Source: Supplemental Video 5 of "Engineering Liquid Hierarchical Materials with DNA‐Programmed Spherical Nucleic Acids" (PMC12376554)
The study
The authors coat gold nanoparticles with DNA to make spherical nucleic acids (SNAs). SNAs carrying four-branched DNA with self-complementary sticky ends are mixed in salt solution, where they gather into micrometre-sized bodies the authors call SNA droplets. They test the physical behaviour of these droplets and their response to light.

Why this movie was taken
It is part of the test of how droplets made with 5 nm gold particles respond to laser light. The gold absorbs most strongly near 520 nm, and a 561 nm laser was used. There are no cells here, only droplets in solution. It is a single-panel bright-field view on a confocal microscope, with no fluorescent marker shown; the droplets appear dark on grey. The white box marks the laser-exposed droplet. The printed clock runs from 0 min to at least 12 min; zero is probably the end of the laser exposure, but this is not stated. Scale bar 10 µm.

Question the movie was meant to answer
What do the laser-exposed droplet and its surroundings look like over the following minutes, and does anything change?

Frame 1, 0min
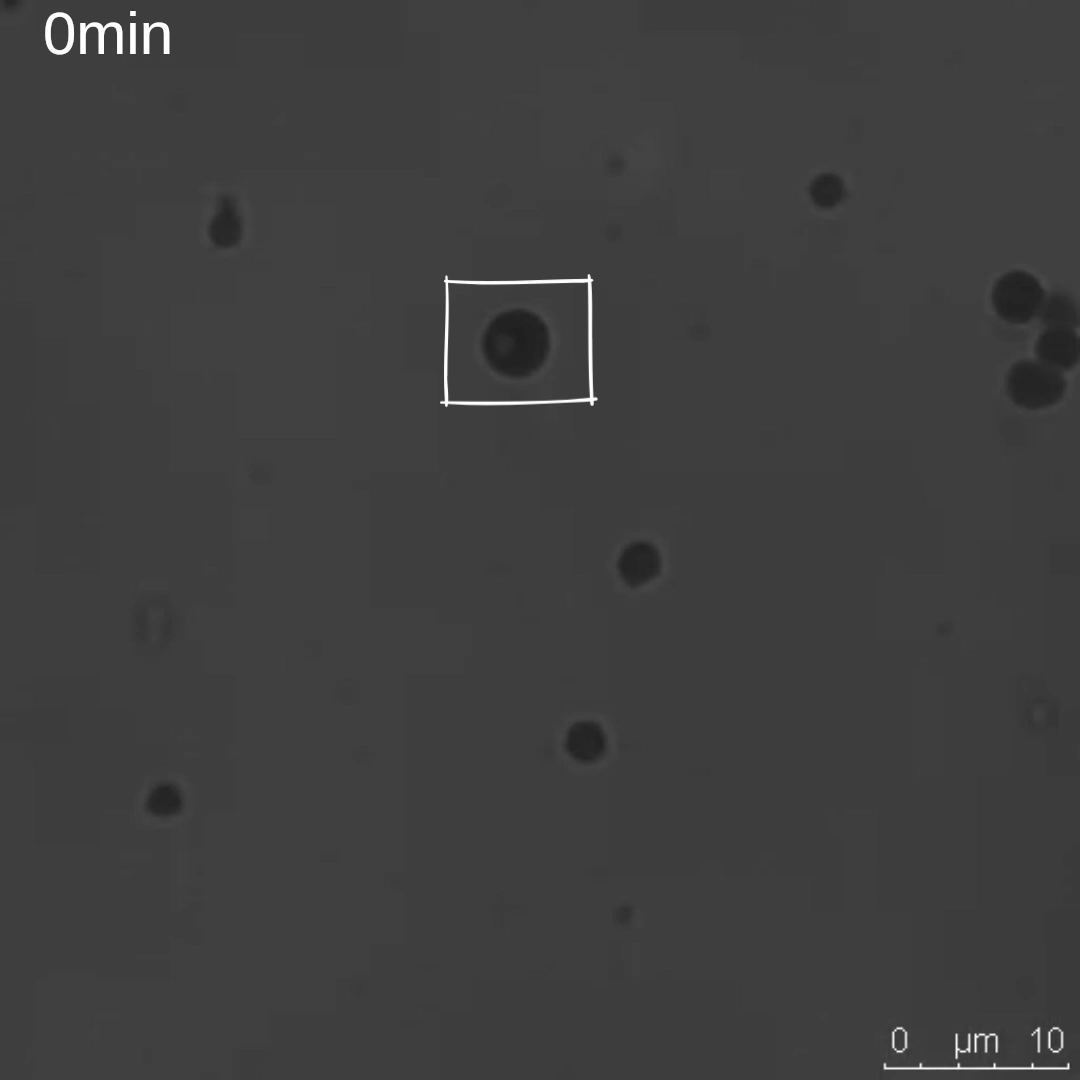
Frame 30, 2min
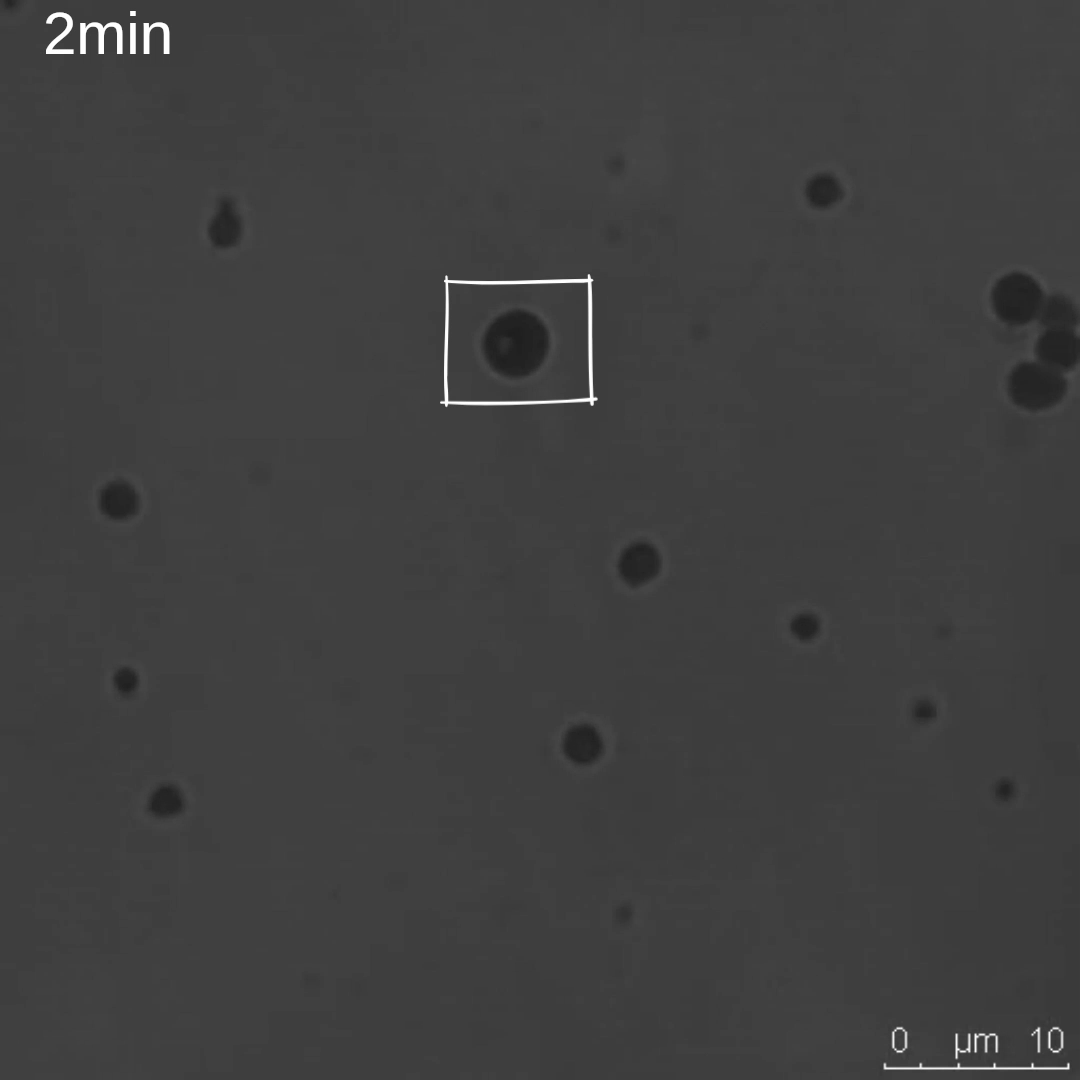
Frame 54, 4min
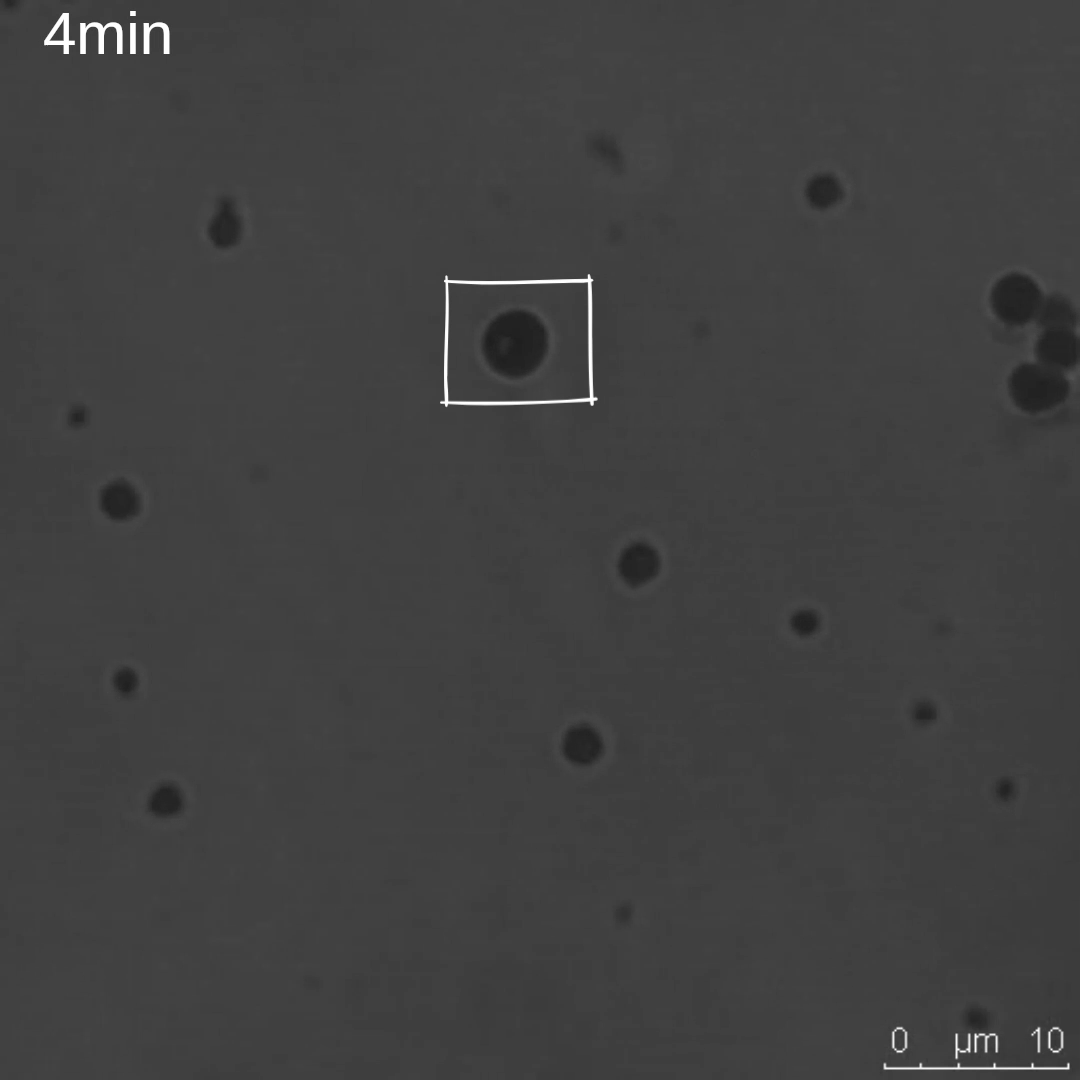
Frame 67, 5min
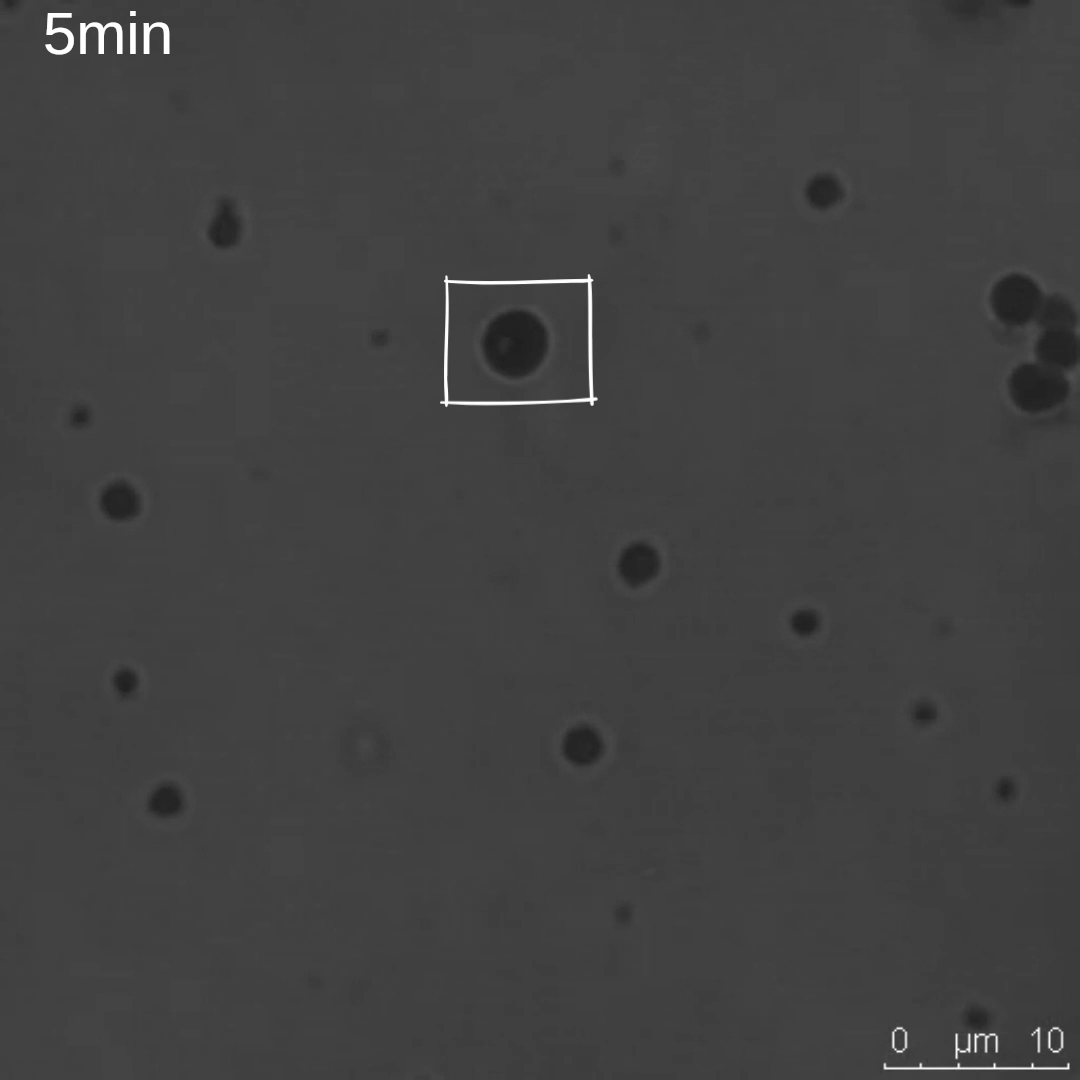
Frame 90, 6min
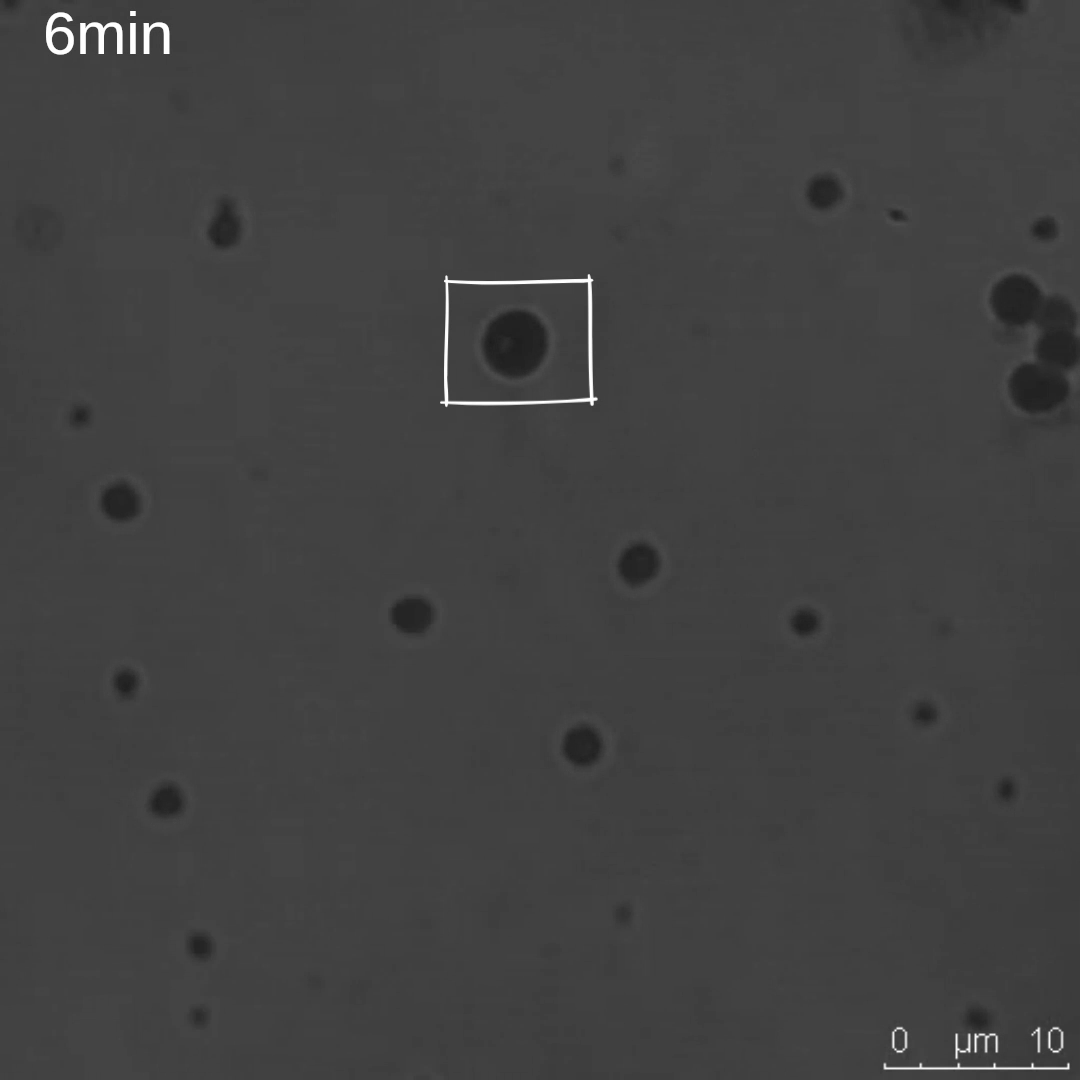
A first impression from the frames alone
Laser mark is visible without fluorescence and refills over about 10 min inside an otherwise unchanged droplet. Seen: a pale bright-field spot loses contrast steadily (about three quarters left at 4 min, a little over half at 6 min, about a third at 10 min, a faint trace at 12 min), while the droplet keeps its round outline. Established: bright-field contrast in these droplets should come mainly from gold absorption and scattering, so losing dye emission alone should barely lighten it. Inference: laser heating thinned or altered the gold-DNA network, and intact network then exchanged in, so the optical mark would follow the gold-bearing network and not only a dye. An important alternative is that the bright-field image is the transmitted signal of a scanning laser the dye absorbs. Bleaching would then lighten the spot with no gold displaced, and refilling would be ordinary dye-strand exchange.

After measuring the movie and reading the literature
Laser-made pale spot in gold-DNA droplet slowly refills
In one droplet of DNA-coated gold particles, a green laser left a pale one-micrometre spot in transmitted light that faded over about 12 minutes; the source paper already reports this, and neither the movie nor the paper's passages read here prove that gold left the spot.

Two limits come first. The bright-field mark rests on one droplet, and the tests that would identify its cause (pre-laser frames, dye-free or gold-free droplets, a second wavelength, a focus stack) are not in the files.

The mark itself is real. In the boxed 3.5 µm droplet an off-centre spot about 1 µm wide reads about 45 grey levels, against 31-34 at other angles of the same radius, and fades to 38. Contrast falls from about 12 to 4 grey levels. It is flat for the first 3 min in the smallest mask, and compression holds some values, so the decay is stepwise. Three of three neighbours tested lack such a spot. The outline stays round; its diameter falls 3% while neighbours fall 6-8%, a general drift.

Supplemental Video 3, the fluorescence recovery movie, shows the same field and droplet. Four of four informative arriving droplets appear at the same minute in both movies, and the dark fluorescent hole starts within about 0.15 µm of the pale spot. The spot is therefore very probably the bleach site, not an inclusion or focus effect.

What the laser changed is untested. Either only Cy3 was destroyed, and the picture is transmitted laser light that Cy3 absorbs, or gold-bearing material was removed or altered. About 49% of the apparent optical depth is missing, whereas about 11 dyes per particle with textbook absorption should supply about 15%. That favours gold. Two results weaken it. Apparent optical depth does not scale with droplet thickness, so darkness is not a calibrated measure of absorber. And the absolute lightening, 0.30 log units, is close to the 0.26 that dense dye alone could give if particles are about 18 nm apart. Recovery rates do not decide, because fluorescence is display-clipped. I put gold removal at 45%, dye alone at 30% and gold altered in place at 15%.

The source paper already reports the finding: blank areas after 561 nm exposure that vanish within 15 min, attributed to photothermal detachment and replenishment by free SNAs, with brightness analysed in Figure S25. I read that caption but could not open the image. Laser-written, self-healing marks are also known in amyloid droplets.

What remains is a small caution. One event serves as both the photobleaching and the photothermal test, and Figure 4d probably plots the same droplet. If gold was displaced, the 7.15 min recovery for 5 nm droplets is not a clean exchange time.

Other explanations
(a) Dye bleaching seen in transmitted 561 nm light, no gold displaced: about 30%. For: Leica SP8 with Cy3 excited at 561 nm; channels registered; confocal transmitted images report absorption at the laser line (PMC4546172); absolute estimate above (0.26 possible, 0.30 seen); recovery constants overlap (fluorescence 5.2-8.2 steps with the clipped reference, 8-25 if the true reference is higher; bright field 8.3-15). Against: relative loss about three times the dye share. The wavelength of the bright-field light is not stated in the passages read.
(b) Gold stays in place but is optically altered (coupling lost, particles reshaped, network swollen), then exchanges out: about 15%. Same movie predicted; not separable here.
(c) Focus, lensing or pre-existing inclusion: about 5%. The spot is off centre, coincides with the fluorescence hole and is absent in 3 of 3 neighbours; no through-focus stack or pre-laser frame to exclude it fully.
(d) Compression artefact as the origin: under 2%; it does distort time course and width. The remaining few percent is unassigned.

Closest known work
Nearest: PMC12376554 (source, opened), same observation and essentially the same interpretation. What is left beyond the passages read is the pairing of Videos 3 and 5 as one event in one droplet, and the unaddressed dye alternative.
PMC12783262 (opened): laser-written local melting and self-healing within minutes in single amyloid liquid-crystal droplets; multiphoton heating, no gold or DNA, recovery of order rather than mass.
PMC4546172 (opened): transmitted-light confocal images report pigment absorption at the laser line; supports the dye rival as a method only.
PMC10275875 (opened, find-words gave no match; abstract only): dilute vacuoles in DNA droplets, made by enzymes rather than light.

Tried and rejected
Thickness check of optical depth across unexposed droplets: failed, so the 49% figure is downgraded from evidence of mass loss to an apparent value, and gold removal is lowered from 60% to 45%.
Dye versus gold from recovery rates: undecided. Video 3 is display-clipped (interior fixed at 234) and bright-field values are codec-held. In the smallest mask fluorescence rises from 78 to 113 over the first 3 min while bright-field contrast stays flat; this speaks against strictly identical recovery, but codec holds could cause it.
Gaussian fits to the clipped fluorescence hole were unstable; hole widths not used.
Specific volume loss of the exposed droplet: not found.
Early crops and fixed fluorescence windows missed the droplet and were redone.
Figure S25 image could not be opened. Literature search covered open titles and abstracts only.

